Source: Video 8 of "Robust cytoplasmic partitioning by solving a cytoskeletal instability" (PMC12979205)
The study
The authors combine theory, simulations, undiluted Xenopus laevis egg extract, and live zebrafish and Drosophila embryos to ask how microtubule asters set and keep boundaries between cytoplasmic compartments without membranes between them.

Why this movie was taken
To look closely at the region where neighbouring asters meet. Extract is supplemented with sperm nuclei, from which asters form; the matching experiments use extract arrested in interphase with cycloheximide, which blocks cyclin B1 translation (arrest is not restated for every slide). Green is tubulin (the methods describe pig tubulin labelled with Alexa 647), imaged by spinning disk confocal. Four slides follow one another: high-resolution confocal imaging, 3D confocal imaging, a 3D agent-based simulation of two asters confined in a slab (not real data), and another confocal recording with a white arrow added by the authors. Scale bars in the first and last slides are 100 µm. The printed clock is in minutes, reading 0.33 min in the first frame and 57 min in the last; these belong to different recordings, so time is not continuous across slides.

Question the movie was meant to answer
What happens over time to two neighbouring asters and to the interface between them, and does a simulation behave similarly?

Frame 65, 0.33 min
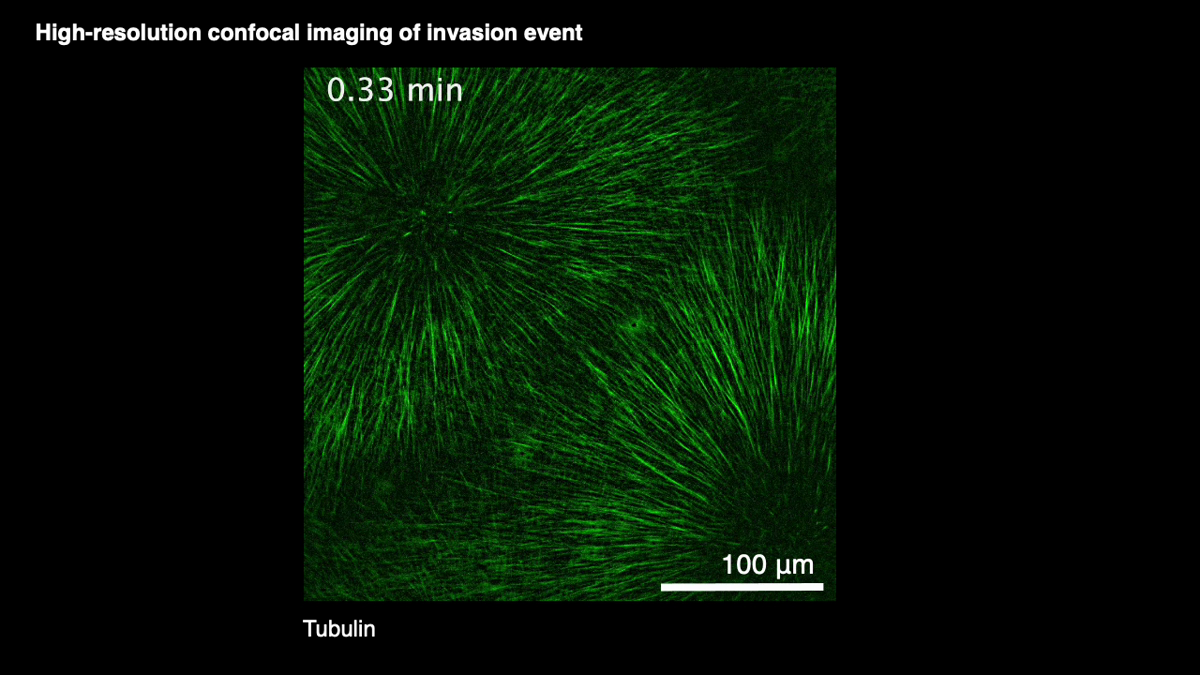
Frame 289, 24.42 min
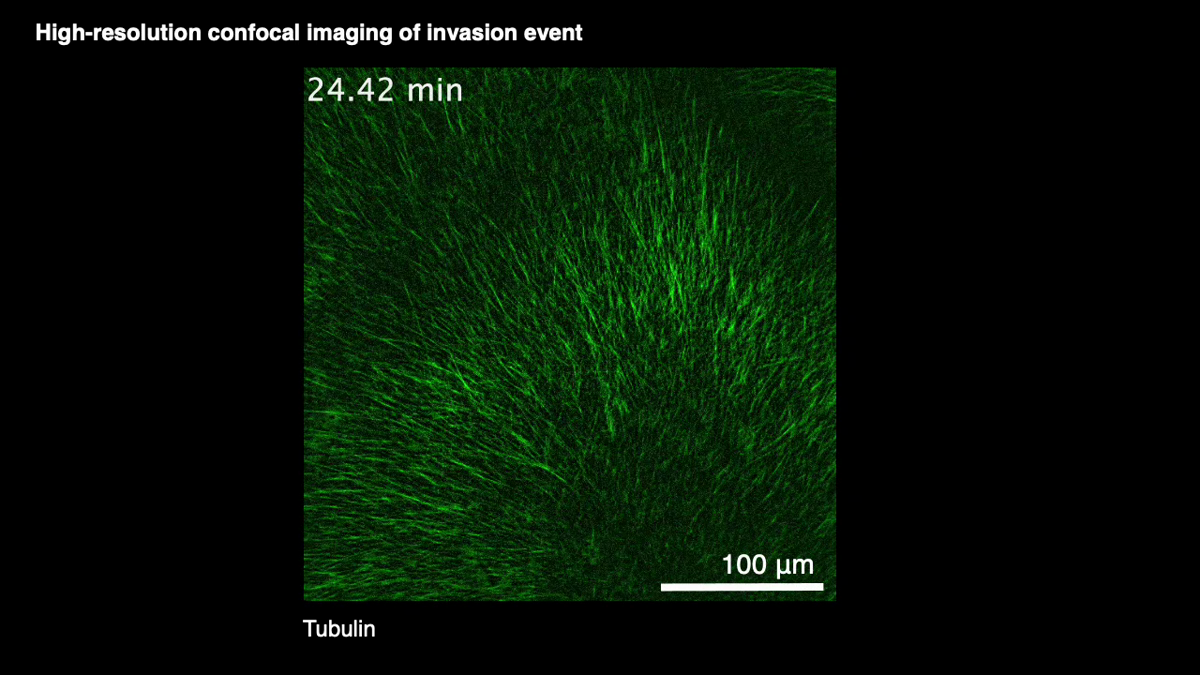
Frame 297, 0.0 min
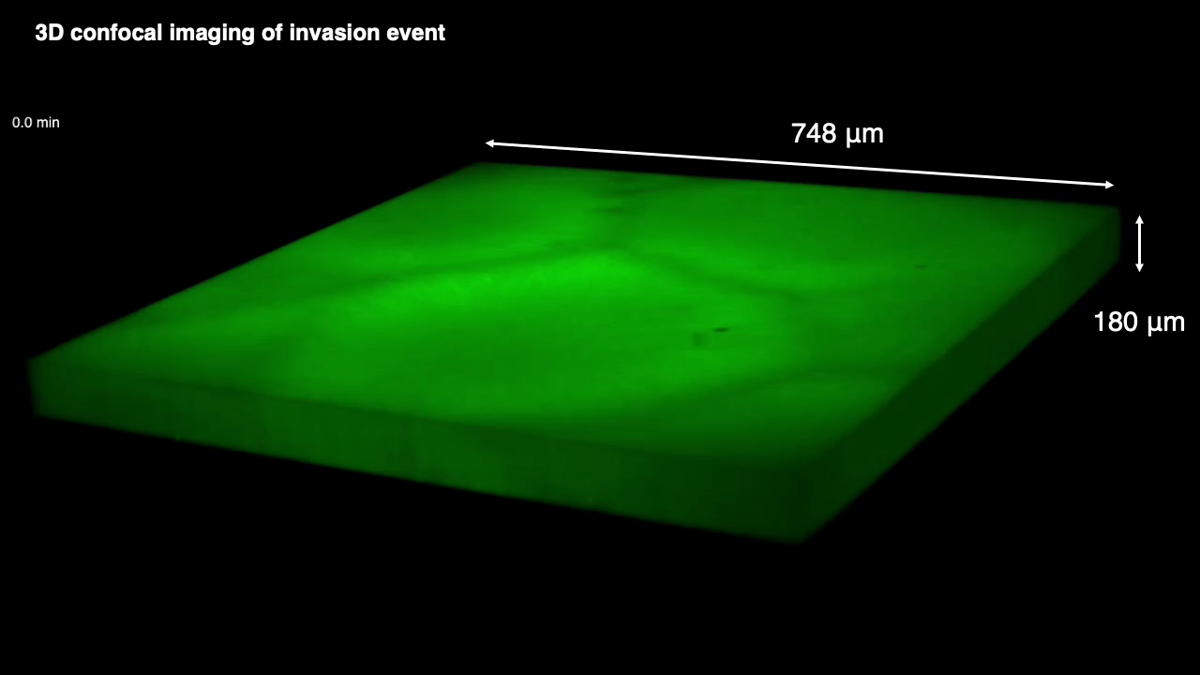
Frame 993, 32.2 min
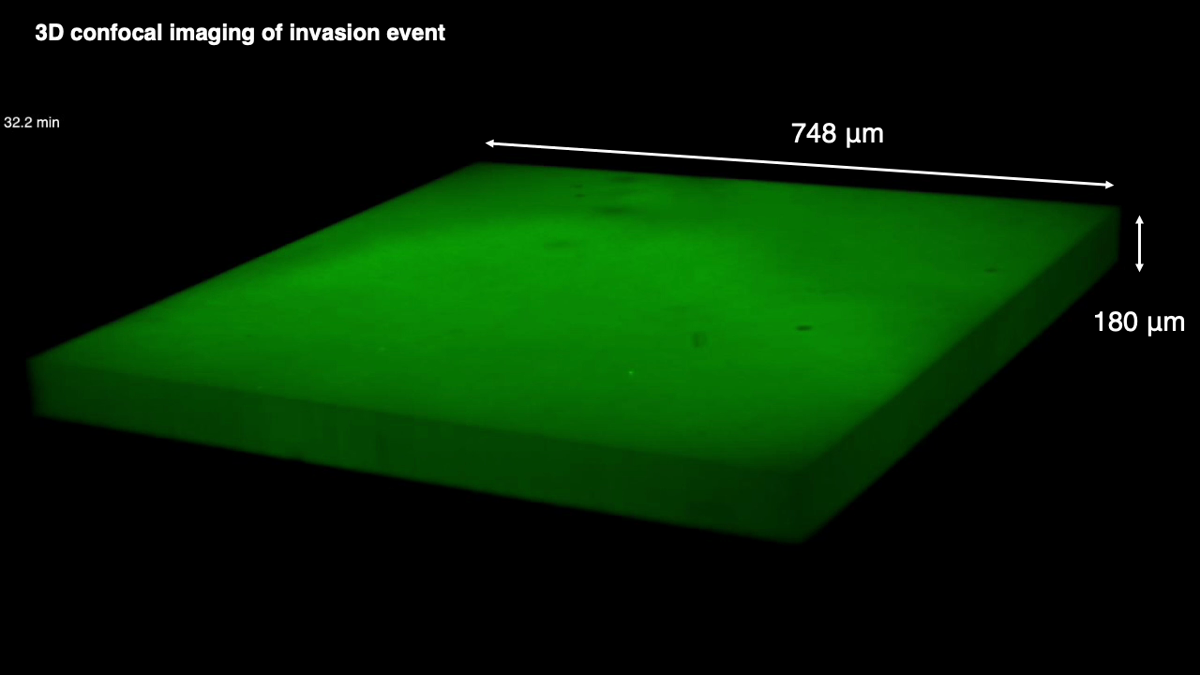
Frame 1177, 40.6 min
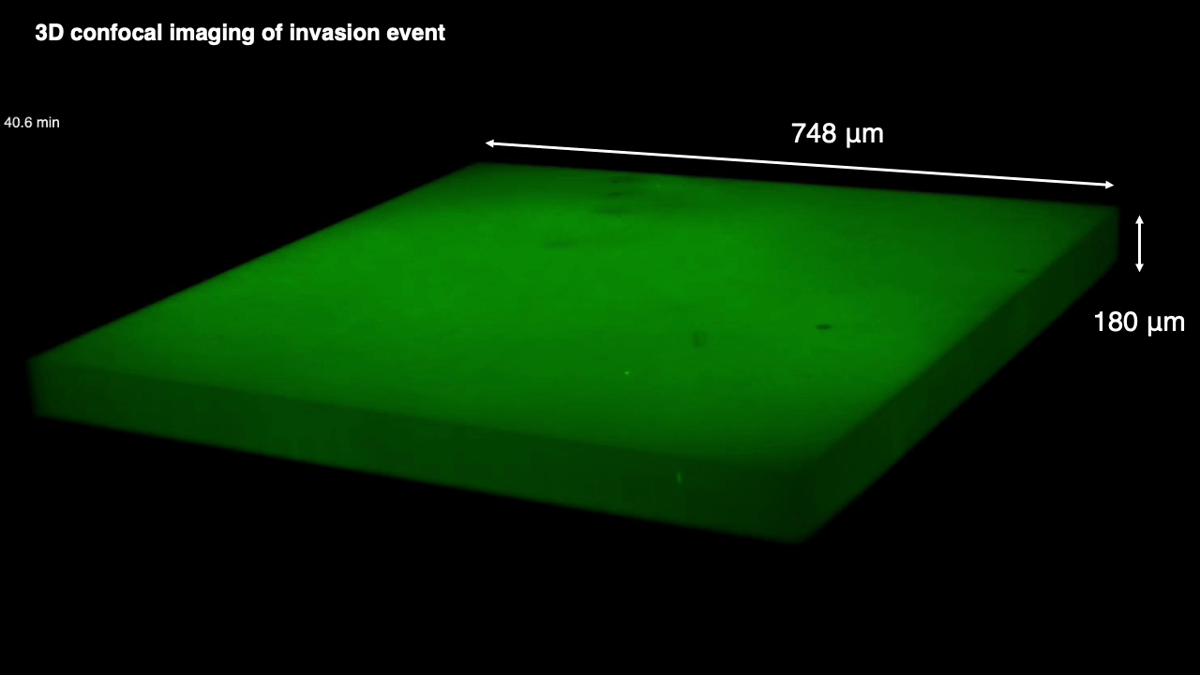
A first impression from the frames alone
The losing aster loses order at its core while its periphery and part of its boundary still stand. At 0.33 min the loser is a crisp radial array. By about 8-11 min its core is a mat of short, poorly aligned microtubules, yet fairly ordered bundles remain at its outer flank and the seam below it persists. In the model the losing array stays radial until a continuous front cuts into its centre. Core-first disorder in place therefore suggests something the model run does not show: the invader arriving above or below the focal plane, an early fall in centrosomal nucleation, or the focus leaving the plane. If real, interface failure could be a consequence of core failure and not its cause.

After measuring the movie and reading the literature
Losing aster loses order from its centre outwards
In one recording of one microtubule aster taking over another in frog egg extract, the losing aster became disordered at its centre several minutes before its sides did, and the winner loosened partly in the same direction, so core disorder alone does not mark the loser and its cause is untested.

The cause cannot be settled here: this slide has no z-stack, centrosome marker or EB1 channel, and only one invasion is resolved at filament level.

In interphase frog egg extract one sperm aster can take over another. The first reader saw the losing aster turn into a mat of short microtubules at its core while its flank and part of the boundary still stood, and suggested that core failure might cause boundary failure.

The pattern is real in the one loser available. Where the two asters' radial directions differ, loser-radial order is lost later with distance: median 4.2 min at 20-40 µm from its centre, 7.5, 10.1, then 11.4 min at 80-110 µm; farther out, near the seam, order is also lost from outside. A ridge-based measure agrees: 0.13 near the core against 0.55 at 80-110 µm at 8 min. Ridges remain, so this is not mere signal loss. Core orientations are nearly flat around 8-11 min and turn clearly toward the winner by 13 min. The published simulation run keeps its loser radial until the front cuts in.

Is this special to the loser? The one winner also loosens from its centre: at 60-90 µm order falls from 0.88 to 0.52 by 10.7 min, then holds near 0.5. So 2 of 2 asters loosen inside-out, but only the loser loses all order. Elsewhere the evidence is mixed. In the last slide 2 of 3 asters widen a dark core, one from about 35 to 75 µm while its seam still stands, but I could not establish which are losers. Only 1 of 4 MCAK-Q710 asters clearly widened its core, and dynein-inhibited asters showed no obvious dark core by eye.

Two ordinary causes fit partly. Branching puts microtubules outward and leaves a sparse core, as the paper measures and models; yet ridge density rises in both inner zones, which simple emptying does not predict. Or the focal plane and centrosomes separate, so filaments are cut obliquely; sharp puncta near the loser's centre until 8-9 min argue weakly against that. An invader on the centre line is invisible to orientation, and the core turning toward the winner before the off-axis outer zone fits one.

Fig. 2b shows this recording, but the paper describes only gain and loss of mass. The nearest outside paper opened describes asters as short, weakly centrosome-linked networks. What remains new is small: order lost core-first in one loser, with a brief near-isotropic interval that the model run lacks.

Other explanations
1. Focal drift or centrosomes leaving the plane. For: both asters of slide 1 change together; winner core dark from the start; no z-stack. Against: end-on puncta stay sharp near the loser centre to about 8-9 min and outer bundles stay sharp. About 0.35 as main cause; overlaps the best explanation.
2. Invader arriving early on the centre line or at another depth. For: on the axis the two radial directions coincide, so orientation cannot see it; winner bias is clear in the core at 13.4 min, ahead of the off-axis 80-110 µm zone (18.6). Against: no two-peaked orientations at 8-11 min. Contributes 0.4; sole cause 0.15.
3. Loser-specific core failure that makes the seam fail. For: only the loser loses all order; the right aster of slide 4 widens its core before the seam goes. Against: the slide 1 winner loosens in the same direction. Untested: no centrosome or EB1 label, and seam timing on the axis cannot be read from orientation. About 0.15.
4. Display or noise artefact. Against: steady ridge density, ordered flanks in the same frames. About 0.05.

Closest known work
Nearest: PMC12979205 (source, opened): same recording, hollow density profile and loss of the invaded aster; no orientation measure. PMC5207775 Ishihara 2016 (passages opened): asters as networks of short, non-centrosomal microtubules, robust to detachment from the centrosome; single growing asters, no invasion. PMC7759381 Pelletier 2020 (passages opened): interacting interphase asters, moving centres; no core-first disorder found. PMC12516129 (abstract only): acentrosomal asters of reversed polarity; different. Left as new: the radius-by-time order measurement and a short near-isotropic interval in one loser. Searches found no such report; they match titles and abstracts only.

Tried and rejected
Fixed-centre winner order: turns negative, but inflated by the centre's movement; moving fitted centre used. A check ridge angles rejected (horizontal line read as 90 degrees); redone in a check, four line angles correct. Brightness over time in slide 1 rejected (normalised frames). Front-versus-rear comparison rejected because both radial directions coincide on the axis (rear floor about 0.5). MCAK-Q710 as proof of general core widening rejected: only 1 of 4.

